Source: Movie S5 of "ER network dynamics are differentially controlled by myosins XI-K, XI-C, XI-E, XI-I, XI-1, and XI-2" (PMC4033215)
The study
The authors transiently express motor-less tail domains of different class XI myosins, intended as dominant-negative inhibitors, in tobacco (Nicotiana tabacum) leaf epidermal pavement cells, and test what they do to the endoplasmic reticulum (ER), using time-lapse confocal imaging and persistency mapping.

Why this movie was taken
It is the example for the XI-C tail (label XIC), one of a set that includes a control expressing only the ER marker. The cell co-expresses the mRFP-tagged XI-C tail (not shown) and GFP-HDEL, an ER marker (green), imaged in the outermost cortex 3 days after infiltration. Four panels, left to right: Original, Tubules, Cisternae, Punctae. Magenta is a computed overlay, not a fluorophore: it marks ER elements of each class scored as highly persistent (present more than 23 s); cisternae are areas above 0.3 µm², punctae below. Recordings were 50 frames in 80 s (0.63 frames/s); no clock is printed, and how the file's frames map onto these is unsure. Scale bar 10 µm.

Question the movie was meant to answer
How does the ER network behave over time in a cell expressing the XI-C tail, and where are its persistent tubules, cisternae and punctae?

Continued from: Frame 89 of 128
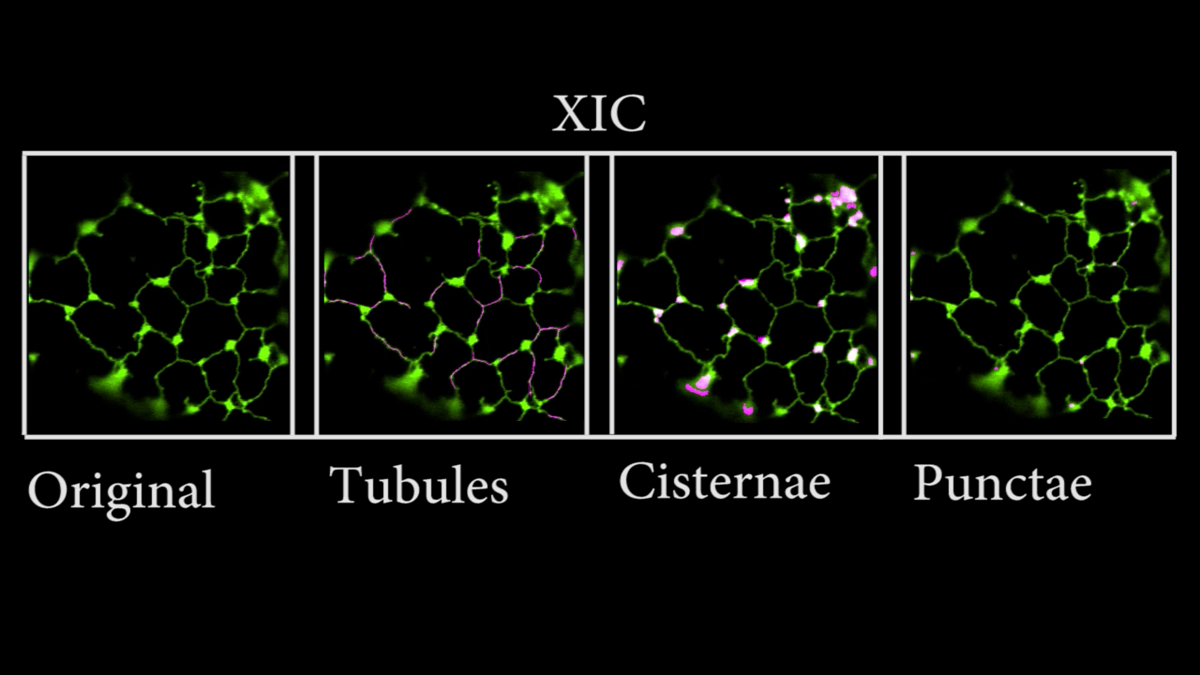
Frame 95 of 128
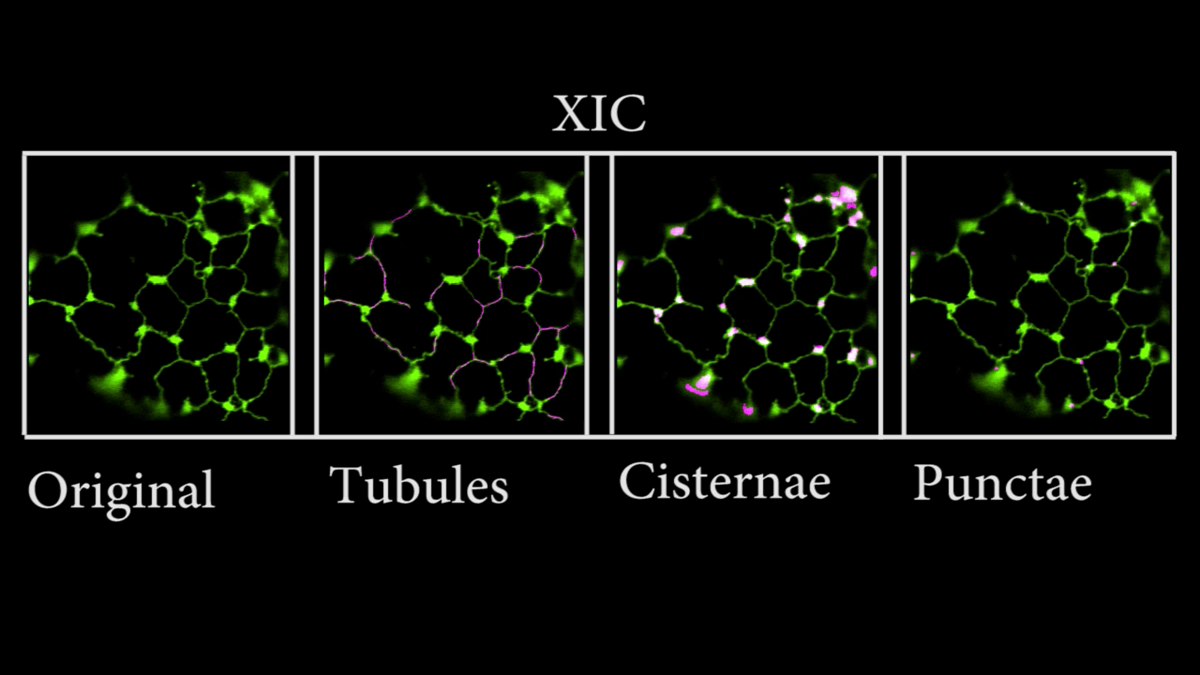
The ER changes how its tubules meet the persistent cisterna near the upper margin, while the cisterna still covers its mark. The compact block first becomes irregular, drawing membrane toward the parent tubule. A thin strand then runs obliquely from that tubule's end to the cisterna, ending as a curled bridge, while the small node above shrinks. By the end the cisterna's lower tip has been drawn up as well. The newer strand keeps its free tip, but its other end now seems to bend down to the parent tubule, so the "firmer attachment" I gave to the small node was probably temporary. Tubules could have slid along the node, pulled by residual myosin or membrane tension; fusion and simple overlap cannot be told apart here.

The cisterna atop the central polygon turns compact, tapers, then widens along the polygon edge, again about one site. The curl left by the retracted side tubule folds into that polygon's lower-left junction, returning its membrane to the node. The small ring below the persistent cisterna flattens and rounds up again. The large polygons survive, so rewiring remains local.

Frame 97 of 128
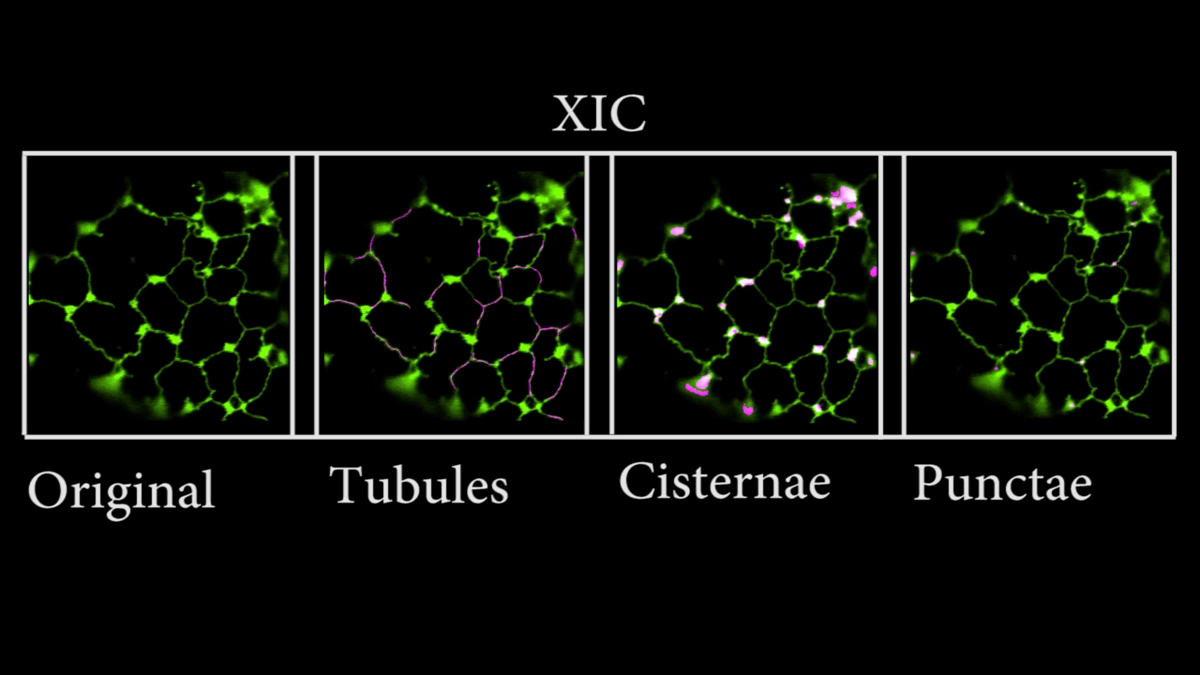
The ER begins to pull the persistent cisterna near the upper margin off its site. In a single image step the cisterna's body shifts toward the parent tubule and becomes slanted, so the far part of its persistent mark is left bare for the first time in many views. The roots of its side and downward tubules are drawn along. If this node is tethered, the tether is giving or the membrane is sliding past it.

The tubule leading to the marked punctum now turns a sharp corner below it, and the punctum hangs on a short separate link. The three-way junction has probably slid along the tubule toward the cisterna, though a fusion or a small dip out of focus could look similar.

The small node above fills out, and the parent tubule now appears to run straight into it. The bridge I described is thus only a hook curled beside the cisterna, one more brief arrangement. The newer strand keeps its free tip.

Elsewhere, the elongated node at the right of the network rounds up, while the large polygons survive. Tension or residual myosin could reposition junctions this way without breaking the larger framework.

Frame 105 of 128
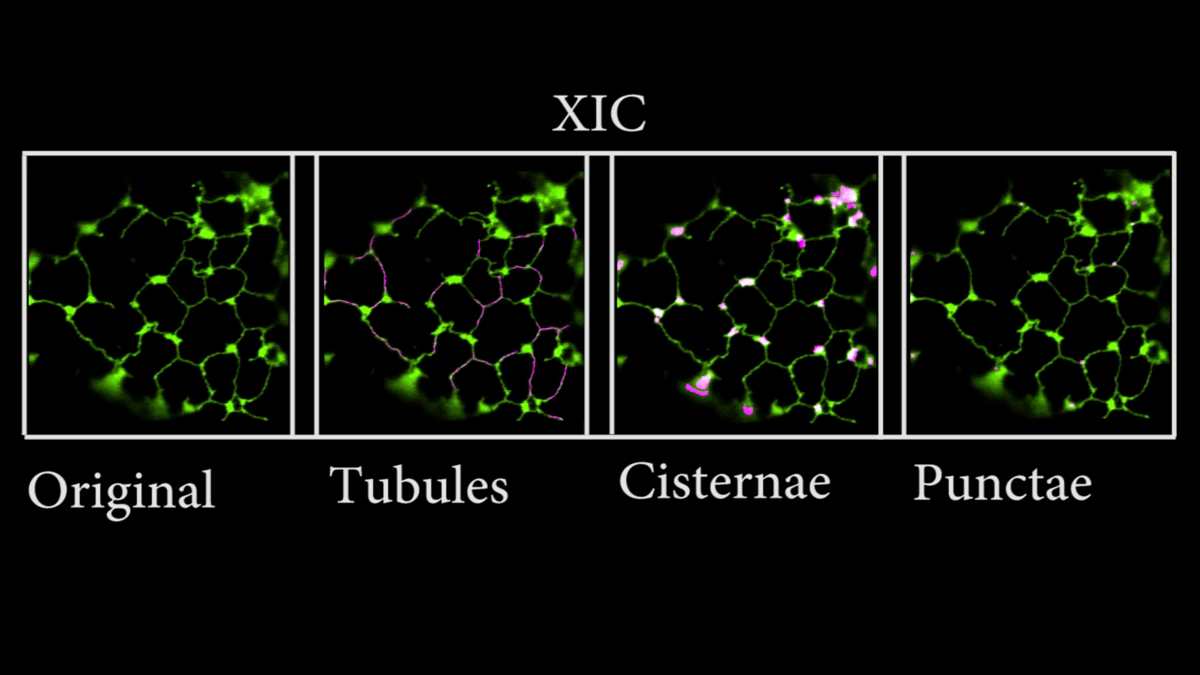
The ER now sends a new tubule into the large open mesh below the upper margin, the clearest outgrowth so far. A short spur appears on the beaded tubule, then lengthens in successive views into a nearly straight, blind-ended strand about 4.8 µm long, some two-thirds of the central polygon's width. It gains that length in about 5 s, roughly 1 µm/s, close to the 1–1.5 µm/s given for plant ER tubules (PMC5216105). The beads at its base thin meanwhile, so they may have supplied membrane. Fast, directed lengthening with a free tip suggests pulling along a track, probably by residual myosin on actin; tension alone explains this less well, though a tubule rising into focus could look similar. The strand has reached no neighbour and carries no persistence mark.

The central polygon's two lower junctions become drawn out but keep their tubules. The persistent cisterna near the upper margin regathers into a compact triangle, but about 0.9 µm from its former position, with much of its mark uncovered; even this node can be displaced. Thus the XI-C tail has not abolished tubule outgrowth in this cell, yet the large framework persists.

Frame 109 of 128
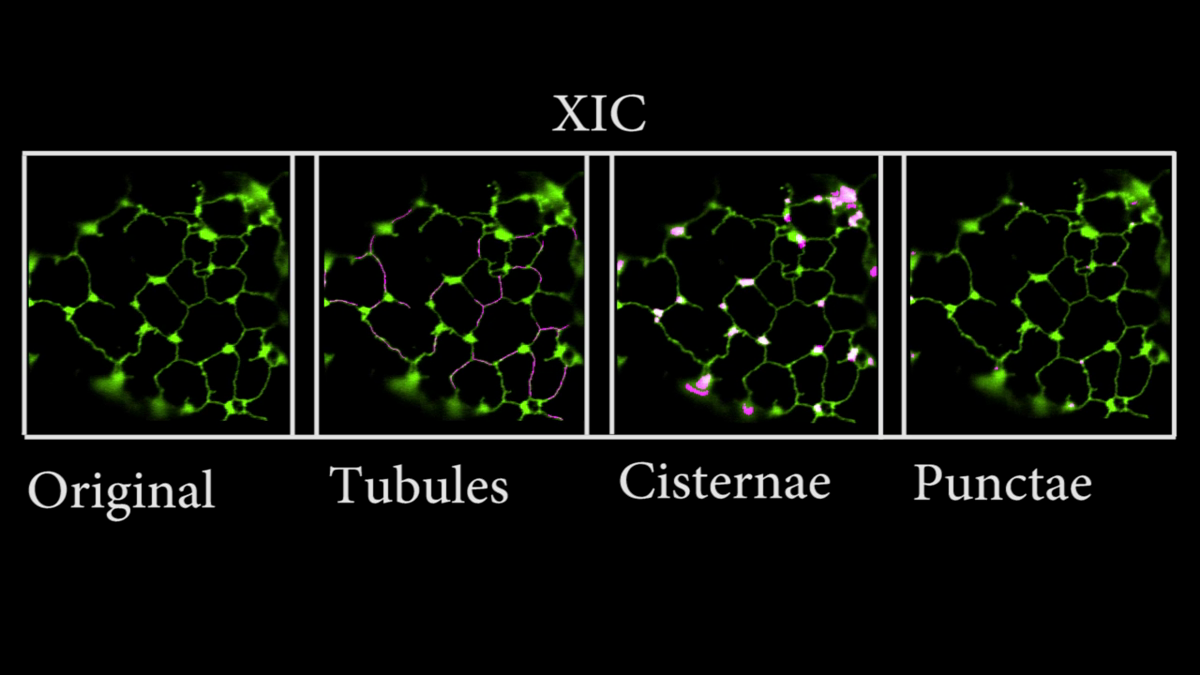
The ER has stopped extending its new tubule and takes some of it back. The strand in the large open mesh bends first, then ends roughly a quarter shorter, its tip still blind and drawn toward the beaded parent tubule. It never reached a neighbour to fuse with, so loss of a motor's pull, or detachment from an actin track, would let membrane tension retract it. A tip leaving the focal plane could look similar. The directed outgrowth I described was therefore short-lived, though it still argues against a complete block of tubule extension.

The three-way junction beside the marked punctum slides about 1 µm toward the persistent cisterna, leaving the punctum on a separate oblique link, so even a junction with persistent neighbours can move. The older short spur on the parent tubule lengthens a little without a new connection. The drawn-out junctions below the central polygon shorten again: the right one becomes a compact node, while the left one loses its hooked fold. Both keep their tubules and stay close to their persistence marks. Failed extensions and recoiling nodes thus leave the large framework unchanged.

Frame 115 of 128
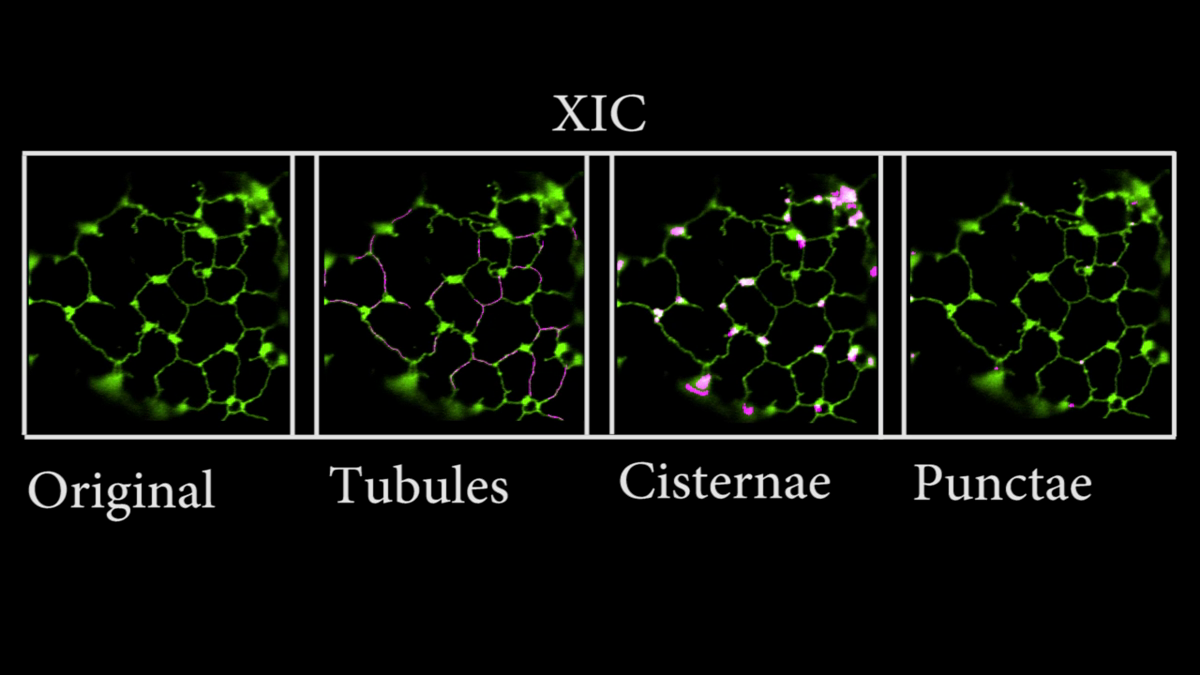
The ER regrows its blind-ended tubule into the large open mesh, then loses much of it abruptly. The strand straightens and lengthens to about 5.2 µm, past its earlier longest reach, then in one image step crumples into a wavy stub reaching about 3 µm from the beaded parent tubule. My note that it had "stopped extending" described only a pause. Repeated growth without a lasting connection suggests intermittent pulling, probably by residual myosin on actin. The sudden, crumpled recoil fits release of an unanchored tip, although dipping out of focus could contribute.

Near the lower margin, the solid sheet beside the small ring loses about a third of its area and shifts to the ring's upper corner, uncovering the cisternal persistence mark there, while the ring's opening stays much the same. The lost membrane probably flows into neighbouring tubules. The small node farther along that margin also slides off its persistent punctum, so marked sites are not continuously occupied.

The upper persistent cisterna stretches, then broadens, staying at its displaced position. The large polygons survive. Free ends can therefore move quickly within an otherwise stable framework.

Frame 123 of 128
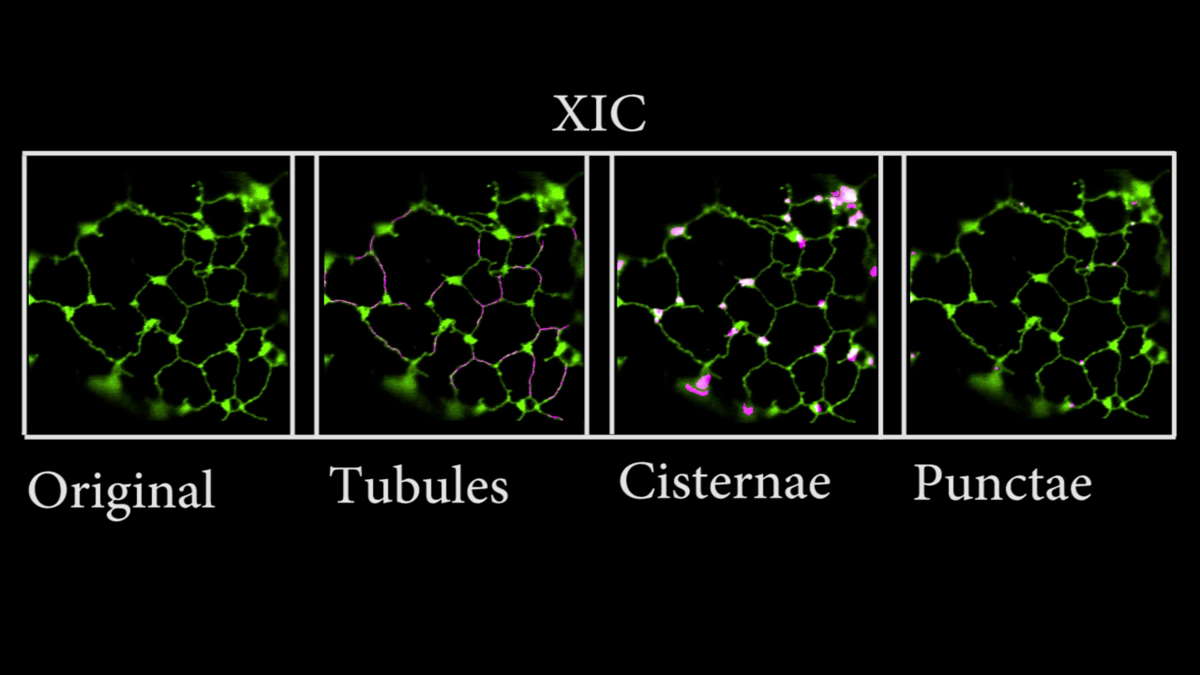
The ER finishes taking back its failed outgrowth. The wavy stub shortens further and folds into tiny loops and beads on the parent tubule, leaving no strand in the large mesh. Membrane tension could reel in an unattached tubule this way, and the beads would then be returned membrane, though a dip out of focus could hide part of it.

Along the same parent tubule, the loop beside the upper persistent cisterna is drawn out into two near-parallel strands enclosing a narrow slit. Its branch point slides outward along the parent by about 2 µm, taking up the old short spur as it passes, and the arrangement persists to the end. Sliding fits this unzipping best, though fusion of the spur could have helped. The cisterna becomes slanted, still displaced toward the parent tubule, and the newer strand keeps its free tip.

Near the lower margin, membrane regathers into the sheet beside the ring, reversing the earlier loss, and partly covers its mark again. The central polygon's lower-left junction sends up a short spur, then ends hooked. Every large polygon survives, so membrane keeps moving between tubules and sheets while the framework holds.

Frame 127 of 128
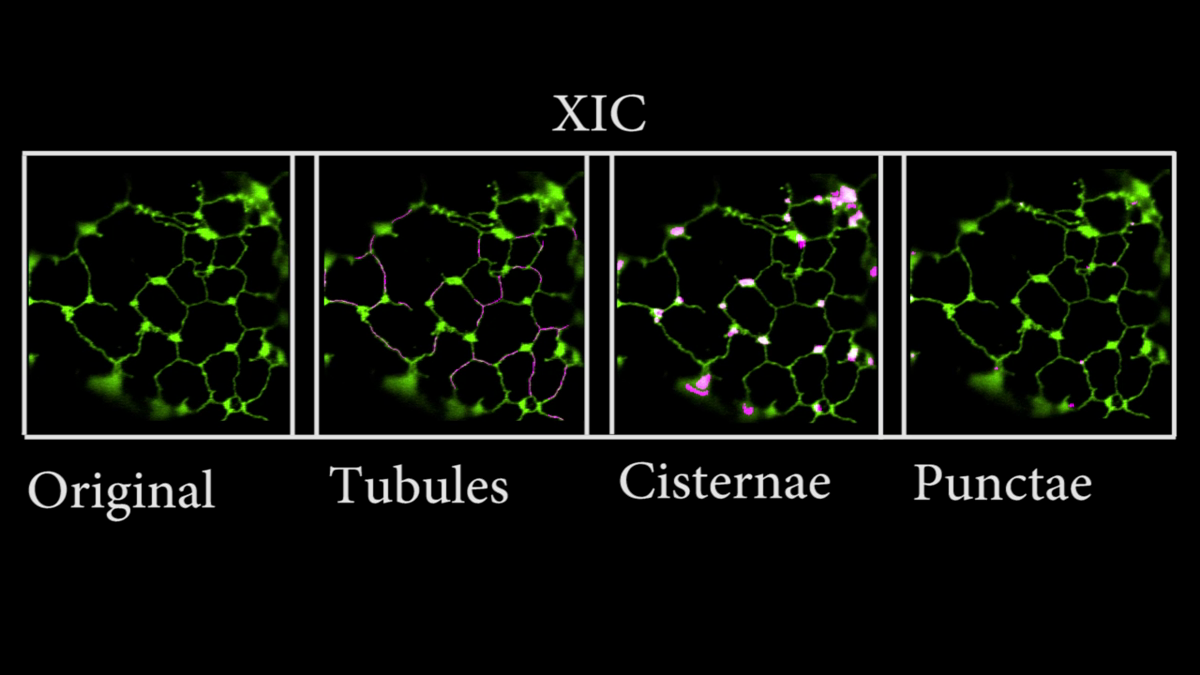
The ER ends the recording much as it has behaved throughout, with membrane shifting around long-lived nodes inside an unbroken framework. The central polygon's lower-left junction loses its hook and rounds into a compact node, so that fold was temporary. The cisterna atop the polygon tapers, then regains its block shape over its persistent mark. Near the lower margin, the ring widens while the sheet beside it keeps its area, and the nearby node again leaves its persistent punctum bare, so local reshaping continues.

Along the parent tubule, the branch point slides a little farther, the slit widens, and the newer strand's tip comes to meet the strand below, perhaps closing a second small mesh, though overlap cannot be excluded. The upper persistent cisterna has not returned to its earlier position.

Across the movie, tubules extend and recoil and narrow meshes form by sliding, but none clearly closes a new large polygon. Tethered nodes with weakened, not abolished, myosin transport fit this behaviour, though tether and motor are unseen. The control cell remodels far more over the same time, but one cell of each kind cannot prove that the XI-C tail increased persistence.

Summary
The cortical ER of this leaf pavement cell is a continuous network of tubules joined at junctions and small cisternae. GFP-HDEL fills its lumen. In plants generally, class XI myosins on actin drive much of its remodelling, while some sites stay anchored. Frames 1–30 hold the first image as a still; frames 31–128 then play 49 images, two file frames each, so one image is about 1.6 s and the live part lasts nearly 80 s.

The opening view shows open polygons with persistent cisternae mostly at junctions. In frames 31–47 membrane fluctuates mainly within nodes. By frame 59 a thin strand has arisen at the upper margin. From frames 65 to 95 one persistent cisterna there repeatedly stretches and regathers about its site; between 95 and 103 its body moves about 0.9 µm and stays displaced. A blind-ended tubule at the central polygon creeps out between 47 and 83, then retracts by 89. A knot of membrane reorganises at 75 and stays reorganised. A second blind-ended tubule grows to about 4.8 µm by 105, shortens by 109, reaches 5.2 µm at 113, crumples at 115 and is folded onto its parent by 123, while a branch point slides along that parent and opens a narrow slit. The large polygons survive to frame 127. Partly tethered nodes, with tension and residual myosin moving membrane between them, would explain this.

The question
The movie answers the descriptive question clearly for this cell. Its ER keeps a stable large framework (compare frames 31, 59 and 127), while sheet edges, free tips and some tubules and junctions remodel. Persistent cisternae (about 22) lie mostly at junctions, persistent tubules (about 29 stretches) along polygon edges, and the 11 persistent punctae mostly on tubules or small nodes. Marked sites can be partly uncovered (frames 81, 105 and 127), so persistent means long-lived, not immobile.

Whether the XI-C tail causes this stability is answered only in part. The study's control cell shows one persistent cisterna, five tubule stretches and six punctae, and its image pattern decays faster: correlation after 16 s is about 0.60, against 0.88 here. The XI-C cell is therefore much stiller than that control, but these are single cells with differently dense networks. A later review lists growth without shrinkage, less sliding and fewer new meshes for the XI-C and XI-E tails (PMC5216105). This cell agrees in its growth and lack of new large polygons, yet its blind-ended tubules do shrink.

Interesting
First, two blind-ended tubules behave differently. One advances at about 1 µm/s, retracts, regrows and collapses (frames 101–123); the other creeps at about 0.06 µm/s for half a minute and retracts in about 5 s (frames 47–89). The fast one may ride on residual myosin, the slow one perhaps on microtubules. I am sure of the sequences, less of the causes, since focus could contribute. Imaging ER with labelled actin and microtubules in thin z-stacks, with and without latrunculin B or oryzalin, would test this.

Second, the persistent cisterna near the upper margin stretches and recoils about one site for half a minute, then shifts 0.9 µm and does not return (frames 65–127). A tether that slips or lets go would explain it; the motion is clear, the tether is a guess. Co-imaging contact-site markers such as NET3C, VAP27 or SYT1, or trapping the node with optical tweezers, would test it.

Third, a branch point slides nearly 3 µm along the upper tubule and opens a lasting slit (frames 115–127), so new narrow meshes can form by unzipping rather than by a tip reaching a neighbour. I am moderately confident, because overlap and fusion look alike in a lumenal marker. Faster super-resolution imaging, plus altered RHD3 activity to change fusion, would separate them.

